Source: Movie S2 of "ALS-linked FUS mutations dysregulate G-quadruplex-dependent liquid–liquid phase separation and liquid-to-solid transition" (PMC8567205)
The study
The authors purify full-length, tag-free human FUS and ALS-linked mutants from E. coli and test in vitro how RNAs that fold into a G-quadruplex (a four-stranded, guanine-rich structure) affect the protein's phase behaviour, using turbidity, microscopy, RNA-binding assays and circular dichroism. No cells are present.

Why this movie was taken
It is the live view accompanying a figure on wild-type FUS with G-quadruplex RNA. Wild-type FUS (2 µM) was mixed with PSD-95 G-quadruplex RNA (2 µM), and the mixture was dropped onto a glass slide and recorded at once at 25 °C. For this set of experiments the paper says that the plasmid DNA used elsewhere to block nonspecific interactions was left out. Single panel, apparently phase-contrast (the method given for the related images), with no fluorescent marker; colour therefore reports no label. The legend calls it real time; no clock or scale bar is visible in the two frames supplied, and the frame interval is not stated.

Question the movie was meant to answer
What do the objects in the FUS and RNA mixture look like, and how, if at all, do their shape, size, number and position change over the recording?

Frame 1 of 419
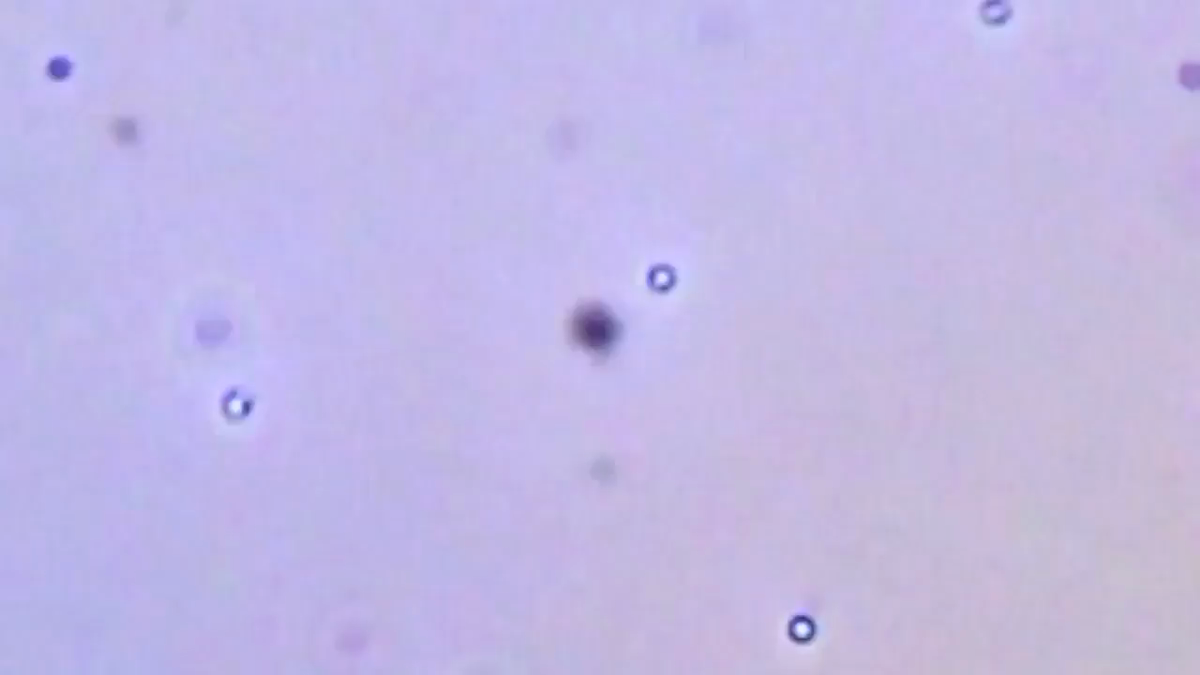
Purified FUS and a G-quadruplex RNA from the PSD-95 mRNA have been mixed at equal concentration, and the pair has probably already begun to condense. From other work, FUS combines a tyrosine-rich, prion-like N-terminal domain with an RNA-recognition motif, a zinc finger and arginine-glycine-rich (RGG) regions, and it binds the folded PSD-95 G-quadruplex with nanomolar affinity (PMC7018707). Tyrosine-arginine contacts link FUS molecules weakly and reversibly (PMC5927716). An RNA that engages several FUS molecules could add crosslinks and lower the concentration needed for phase separation, a process that in neurons helps FUS assemble RNA granules.

With no cells or blocking DNA, the recording can show how these assemblies behave: liquid droplets should drift, fuse and round up again, whereas gelled or solid particles should stick without rounding up.

At this moment the mixture holds a few separate, compact bodies in otherwise clear solution. Several are small and round with sharp rims and bright centres, as expected if surface tension shapes a liquid into small lenses, while fainter or darker ones probably lie at other depths. The darkest body near the centre is larger, blurred, slightly irregular and has no bright core. It is probably a FUS aggregate, which the movie's legend says are present, although debris cannot be excluded from one frame. Roundness alone does not prove fluidity, and without an RNA-free control here the frame cannot show that RNA caused assembly.

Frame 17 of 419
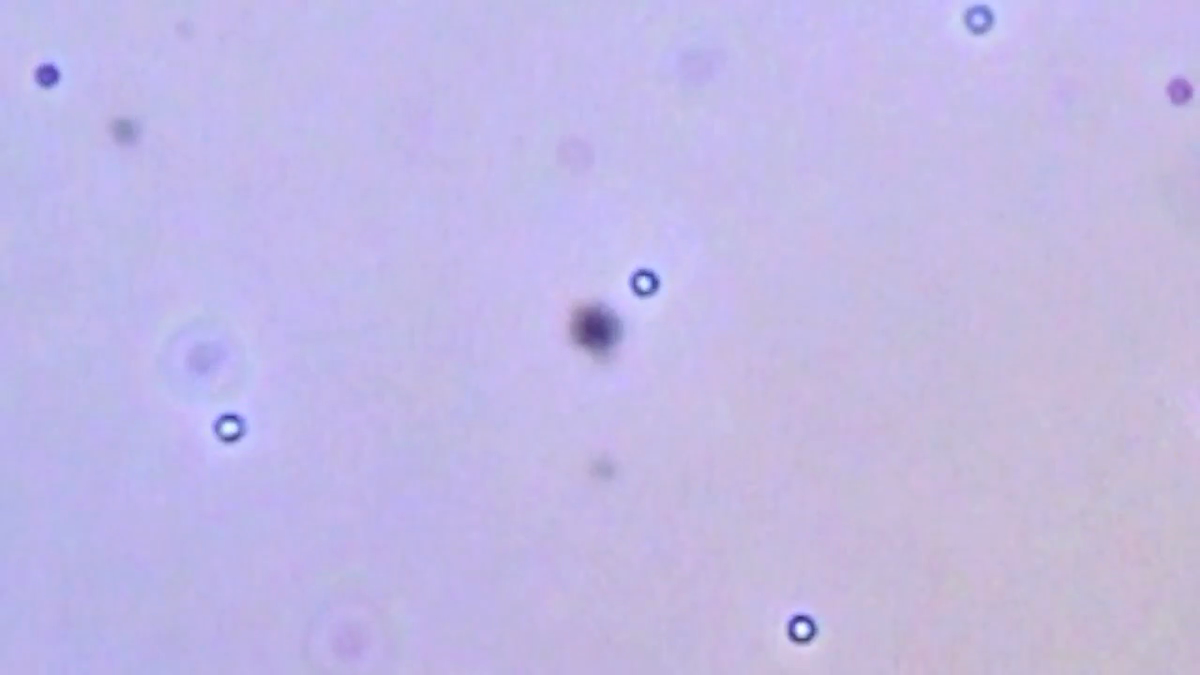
The FUS-RNA bodies are mostly free in solution, carried by the fluid rather than linked in a network. Most have drifted the same general way, but by different amounts and directions, as expected if a weak flow in the fresh drop adds to each body's Brownian motion. Their rims and haloes also change slightly, probably because they move up or down through focus. The recording then appears to repeat one image, so their shared pause is not a physical arrest.

One sharply ringed body has stayed in place while similar ones moved, so it has probably settled and stuck to the glass. The darkest body is equally fixed, which fits a FUS aggregate attached to the glass. Two grey spots do not move either; they may be old deposits, debris or dirt in the optical path.

No bodies have touched, fused or clearly grown. The ring beside the dark body drew closer by about half its own width but stayed separate and round, so their fluidity is still untested.

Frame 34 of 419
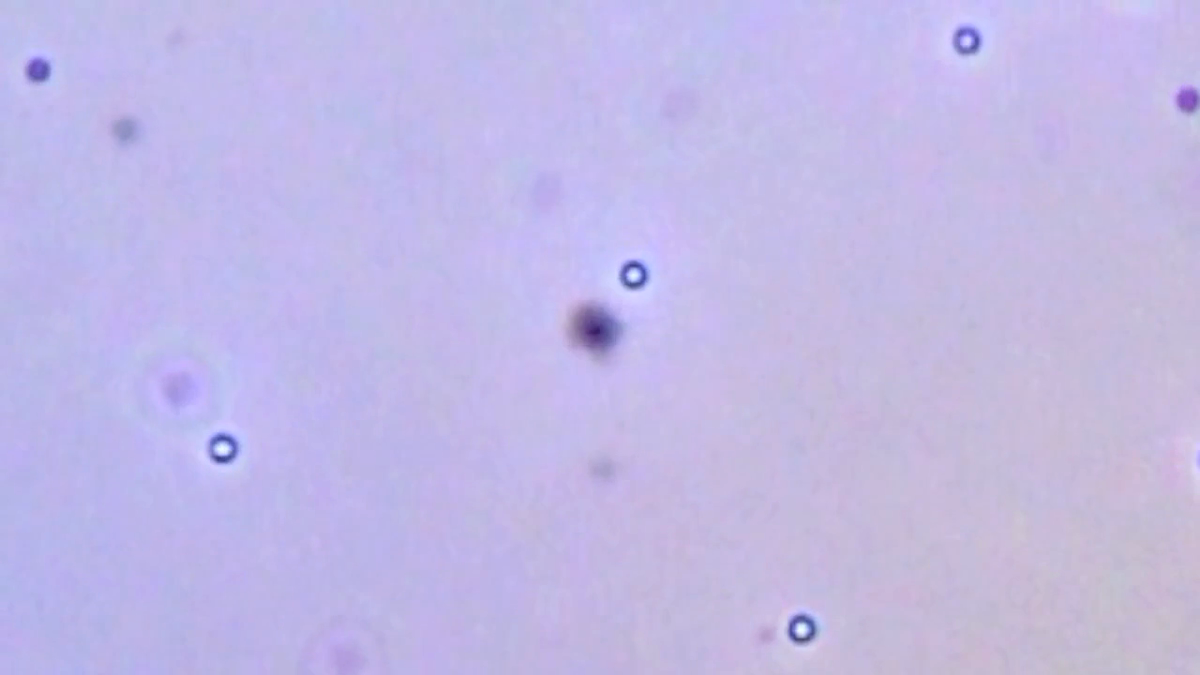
The FUS-RNA bodies are still carried by the drop, and their unequal travel now suggests a flow that varies with depth. The faint, out-of-focus bodies have moved roughly twice as far as the sharp rings, as expected if fluid drags against the glass and runs faster farther from it. The sharp rings share focus with the stuck one, so they probably lie close to that surface.

The ring beside the dark body rose, then dropped back slightly, a reversal that fits Brownian motion on top of the drift. It stayed round and separate, passing without visible attraction.

Another ring looked oval and split while the recording held one image, but it is round now, so this was probably an imaging artefact rather than deformation.

A small faint body has come into view beside the stuck ring. Arrival by drift or a focus change is likelier than fresh assembly, and the two have not merged. No body has clearly grown.

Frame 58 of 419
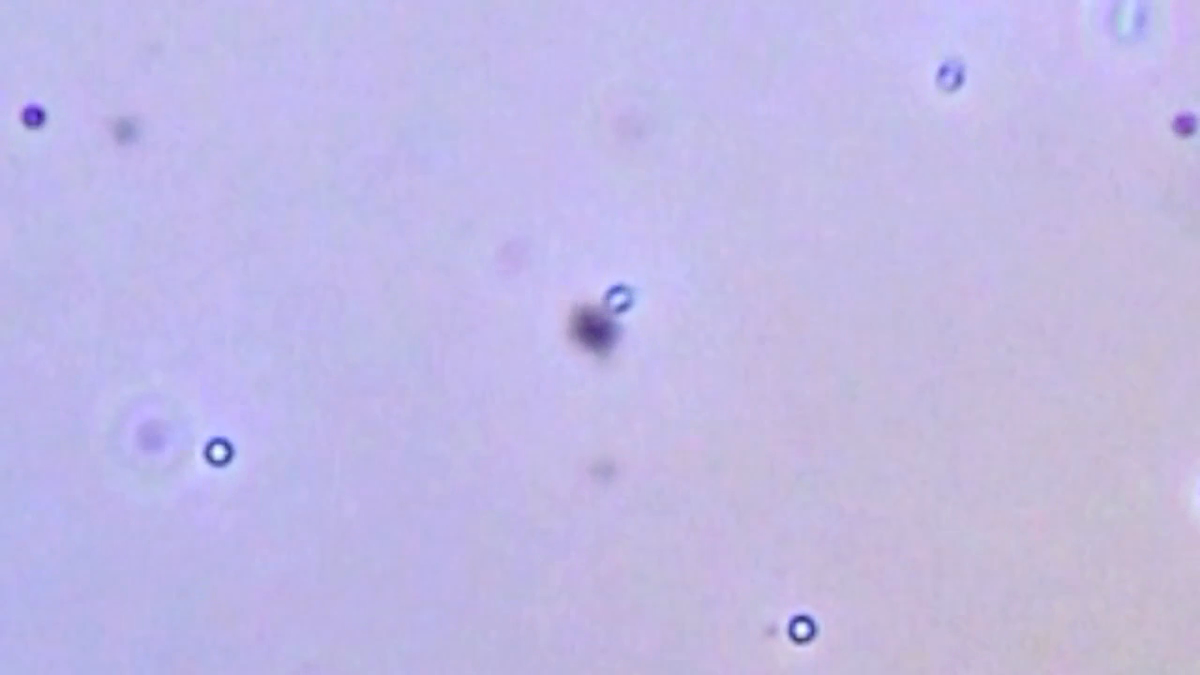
The FUS-RNA bodies continue to drift separately, and none has fused, but the ring near the dark body has now reached it. The ring overlaps the dark body's blurred edge while its own rim can still be traced, and the dark body has neither moved nor changed shape. This could be a first contact between a droplet and an aggregate, or overlap at different depths; one view from above cannot separate them.

Faint bodies again moved farthest, which supports a depth-dependent flow. Yet one sharp ring barely shifted while others in similar focus travelled well beyond it, so focus alone does not set speed. Closeness to the glass or weak, intermittent adhesion may slow that ring.

The two moving rings look oval and broken, while the stuck and nearly still ones stay round. Motion smear or compression explains this better than droplet deformation.

The small body still hovers beside the stuck ring, slightly closer but unmerged. Another ring is drifting in at the field's edge, so the count reflects transport rather than new assembly.

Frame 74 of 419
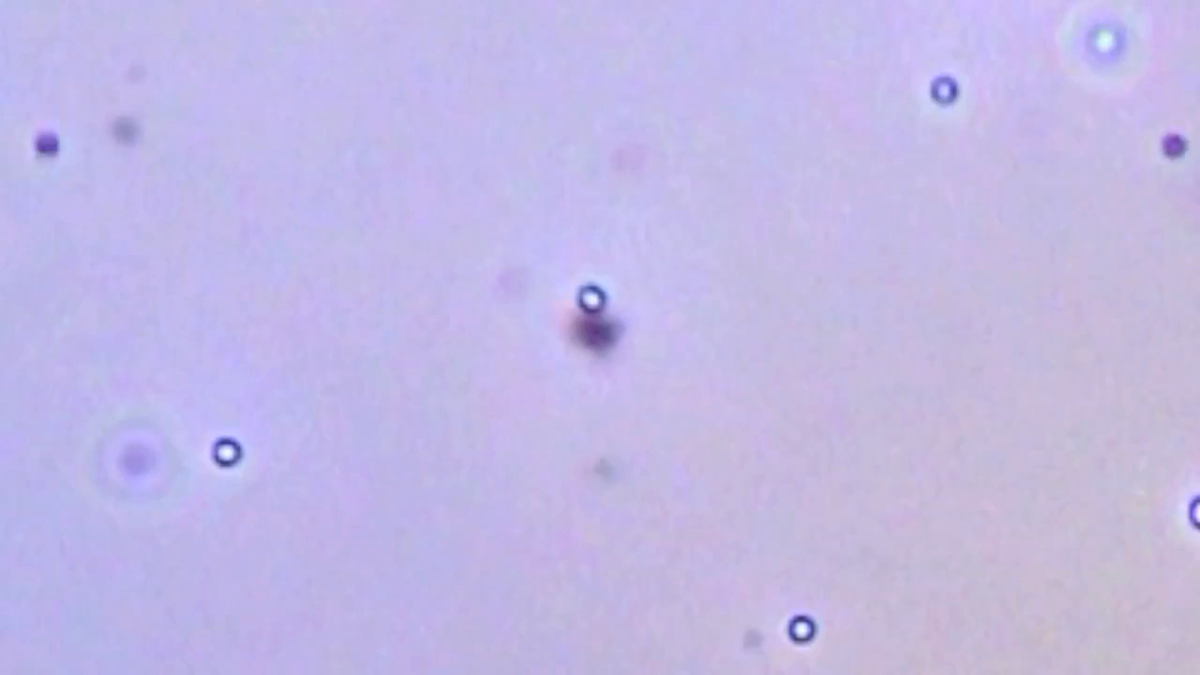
The FUS-RNA bodies keep meeting and parting without fusing, and the small faint body has now moved away from the stuck ring. It had hovered there without forming a lasting attachment, so it was probably at another depth.

The ring beside the dark body shifted sideways along that body's edge by about its own width, while the faint bodies nearby moved mainly down the field. Brownian motion could do this, or the ring may have met a real obstacle; the dark body's fixed position cannot tell these apart. This ring moved about as far as the faint bodies, which further weakens a simple link between focus and speed. The slow ring also crept against the sideways drift of several others, so it is not firmly anchored.

Both rings that looked broken are round again, supporting an imaging artefact over deformation. Bodies arriving at the edge reflect transport, and none has clearly grown, so fluidity remains untested.

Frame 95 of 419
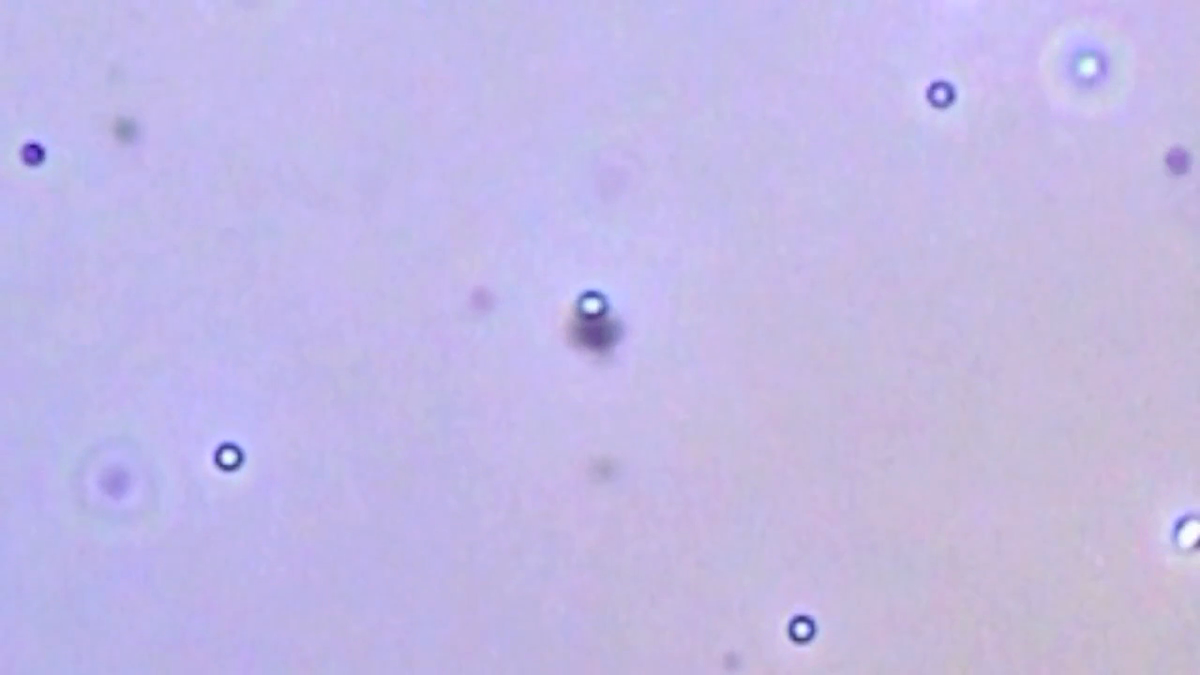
The FUS-RNA bodies are still being carried separately, and the drift now sorts more clearly by focus. The three sharp moving rings, including the one at the dark body, crept only a fraction of their own width, while most faint or haloed bodies travelled one to two widths. This restores some support for flow that is slower near the glass, which I had judged weakened.

The ring at the dark body overlaps it slightly more, yet its rim stays round and traceable. Its slowing need not mean capture, because the other sharp rings moved just as little. Its centre has brightened and its rim thickened, probably because it moved vertically: a protein-rich body with a higher refractive index than the buffer acts as a small lens. One faint body nearby sharpened while another faded, also consistent with focus changes rather than growth or dissolution.

The ring entering at the edge arrived by drift. No fusion occurred, so fluidity remains untested.

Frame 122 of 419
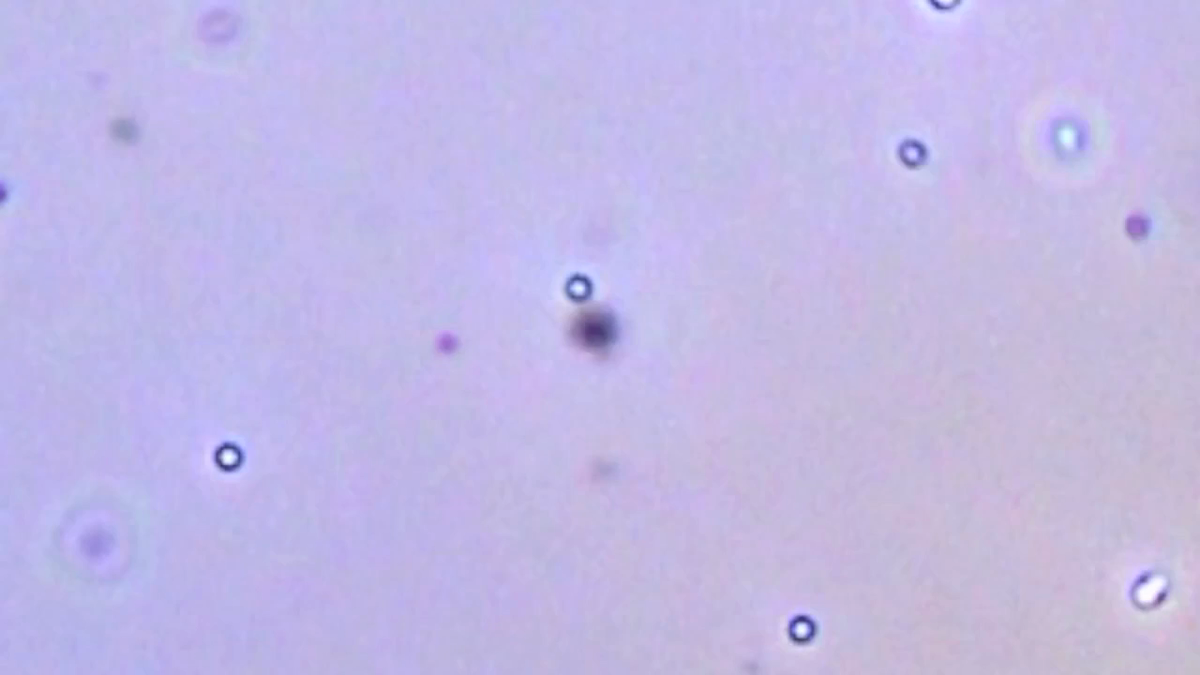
The ring that overlapped the dark body has backed out to its edge, so contact has not yet joined them. It moved up and sideways by about four-fifths of its width, against the general drift, and its rim is round and complete. The dark body has neither moved nor changed shape. The ring has nonetheless stayed within about one and a half ring widths of the dark body's centre, while a comparable sharp ring travelled about two widths away from its own position. Weak, reversible contact therefore fits as well as Brownian motion at another depth. Its bright centre has dimmed again, consistent with a return in focus rather than a change in composition.

Because that other sharp ring moved nearly as far as the faint bodies, my renewed link between sharp focus and slow flow was too strong. The previously slow ring now stays as still as the stuck one, suggesting that it too has adhered to the glass.

The newly entered body looks elongated and changes orientation. It could be a tumbling non-spherical particle or joined pair, but nearby moving bodies also look distorted, making an imaging artefact likelier. Other bodies arrived by drift; none has fused.

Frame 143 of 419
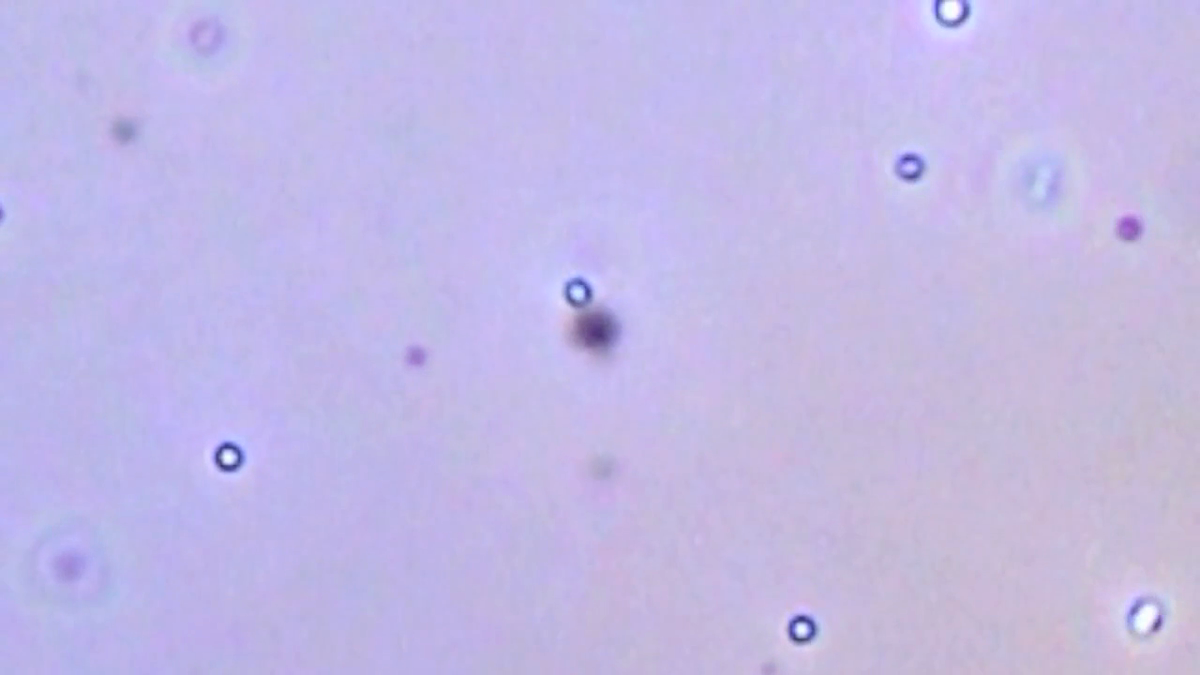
The drop carries most FUS-RNA bodies the same general way, and I see no reliable non-spherical particle among them. The newly entered body still looks elongated, but its long axis turns with its direction of travel: it lies diagonally after a diagonal step and nearly upright after an upright one. An out-of-focus body is also drawn out as it drifts about two widths. Smear of round droplets moving during each exposure explains the first body better than tumbling of a joined pair. Rings that hardly move keep round outlines, as smear predicts.

Faint bodies again travelled farthest. The ring at the dark body slipped back toward its edge by a small fraction of its width, remaining round, and it is still the dark body's close neighbour while other free bodies have moved on. The stuck ring and the formerly slow ring did not move, which supports adhesion to the glass. No fusion or clear growth occurred.

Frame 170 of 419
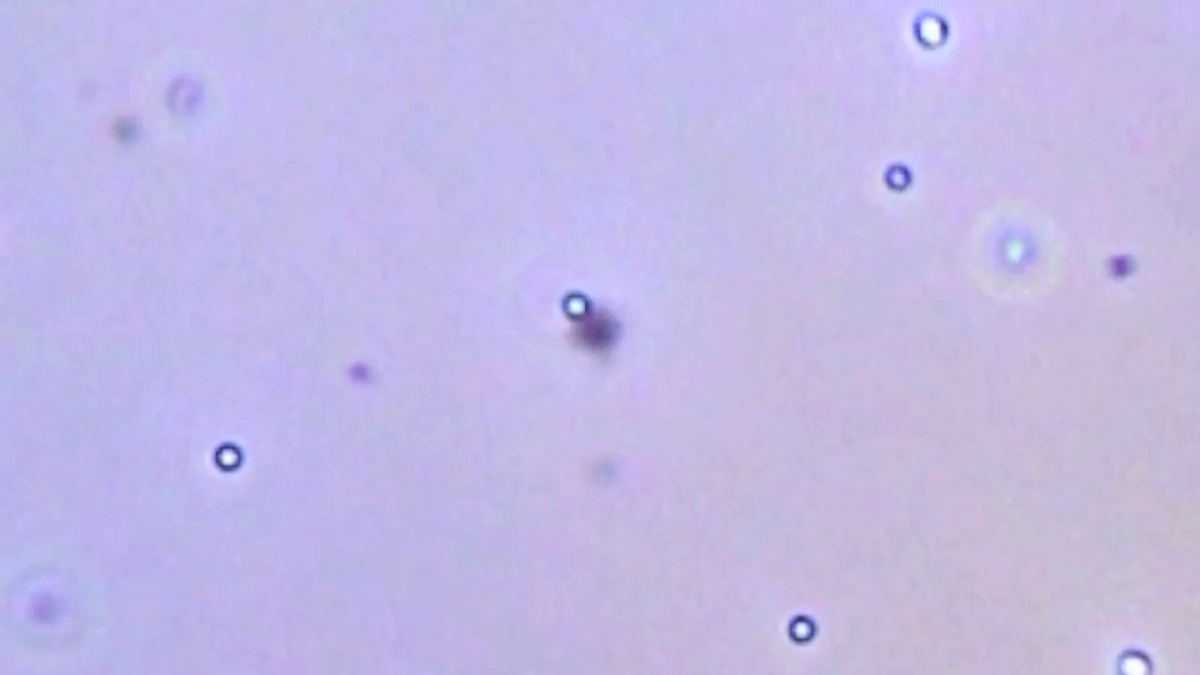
The FUS-RNA bodies are still carried by the drop without merging, and their elongated looks keep reversing. The out-of-focus body that looked drawn out now shows a nearly round, bright core inside an even halo, after drifting more than two widths. The newly entered body rounded as well before it began to leave the field, where its outline is cut off. Round droplets smeared along their paths fit both better than joined pairs.

The ring at the dark body slid back over its edge by about half its width, with its rim intact and its centre brighter again. Another free sharp ring moved about as far, so drift explains this return without attraction, although its long stay there leaves weak adhesion possible.

Faint bodies again mostly travelled farthest, while both adhered rings stayed put. One spot became smaller and darker, probably by changing depth rather than dissolving. No fusion or growth is visible.

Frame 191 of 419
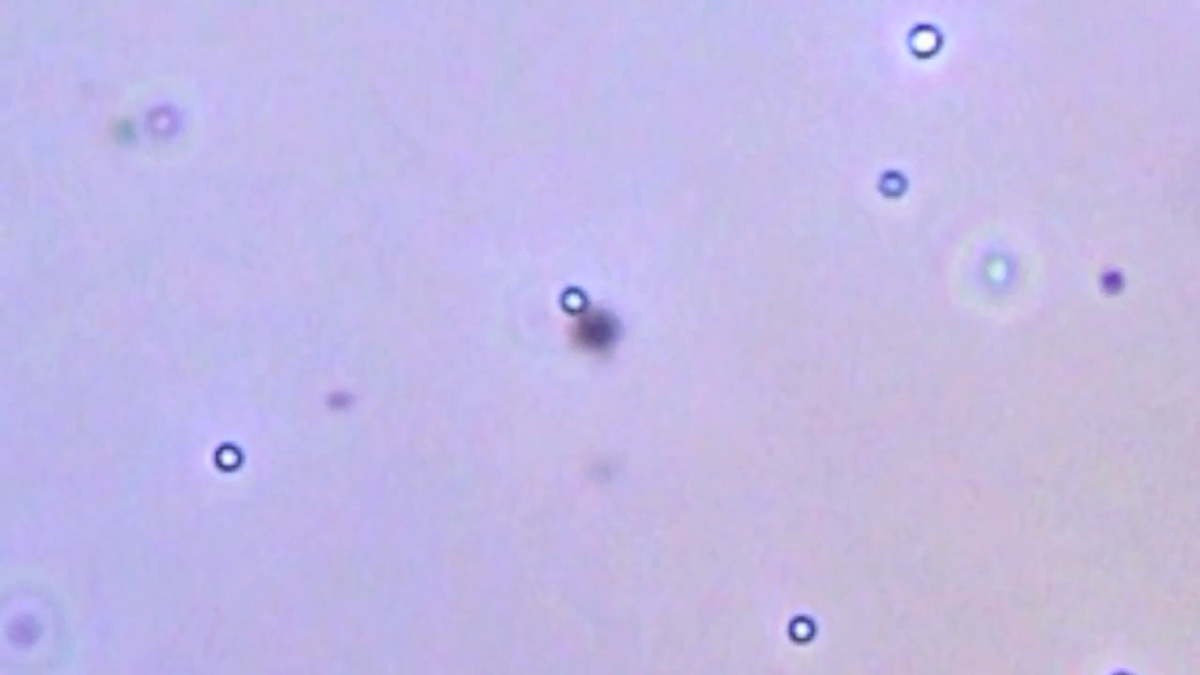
The FUS-RNA bodies remain separate, and their motion shows mainly flow plus Brownian steps. One small drifting body lengthens close to upright and later lies nearly sideways. Its latest steps had the same character, steeply downward first and then more sideways, so smear along its path explains these shapes better than tumbling of an irregular particle. A genuinely non-spherical body is not excluded for something so small and faint, but nothing here requires one.

The ring at the dark body edged away by a fraction of its width, against the drift. It has now shifted back and forth along that edge for many frames while other free bodies crossed much of the field. Weak, reversible contact with the dark body therefore fits at least as well as Brownian motion alone.

Faint bodies again moved farther than the sharp free rings, supporting depth-dependent flow. Both adhered rings stayed put. A bright body is leaving the field, so the falling count reflects transport rather than dissolution.

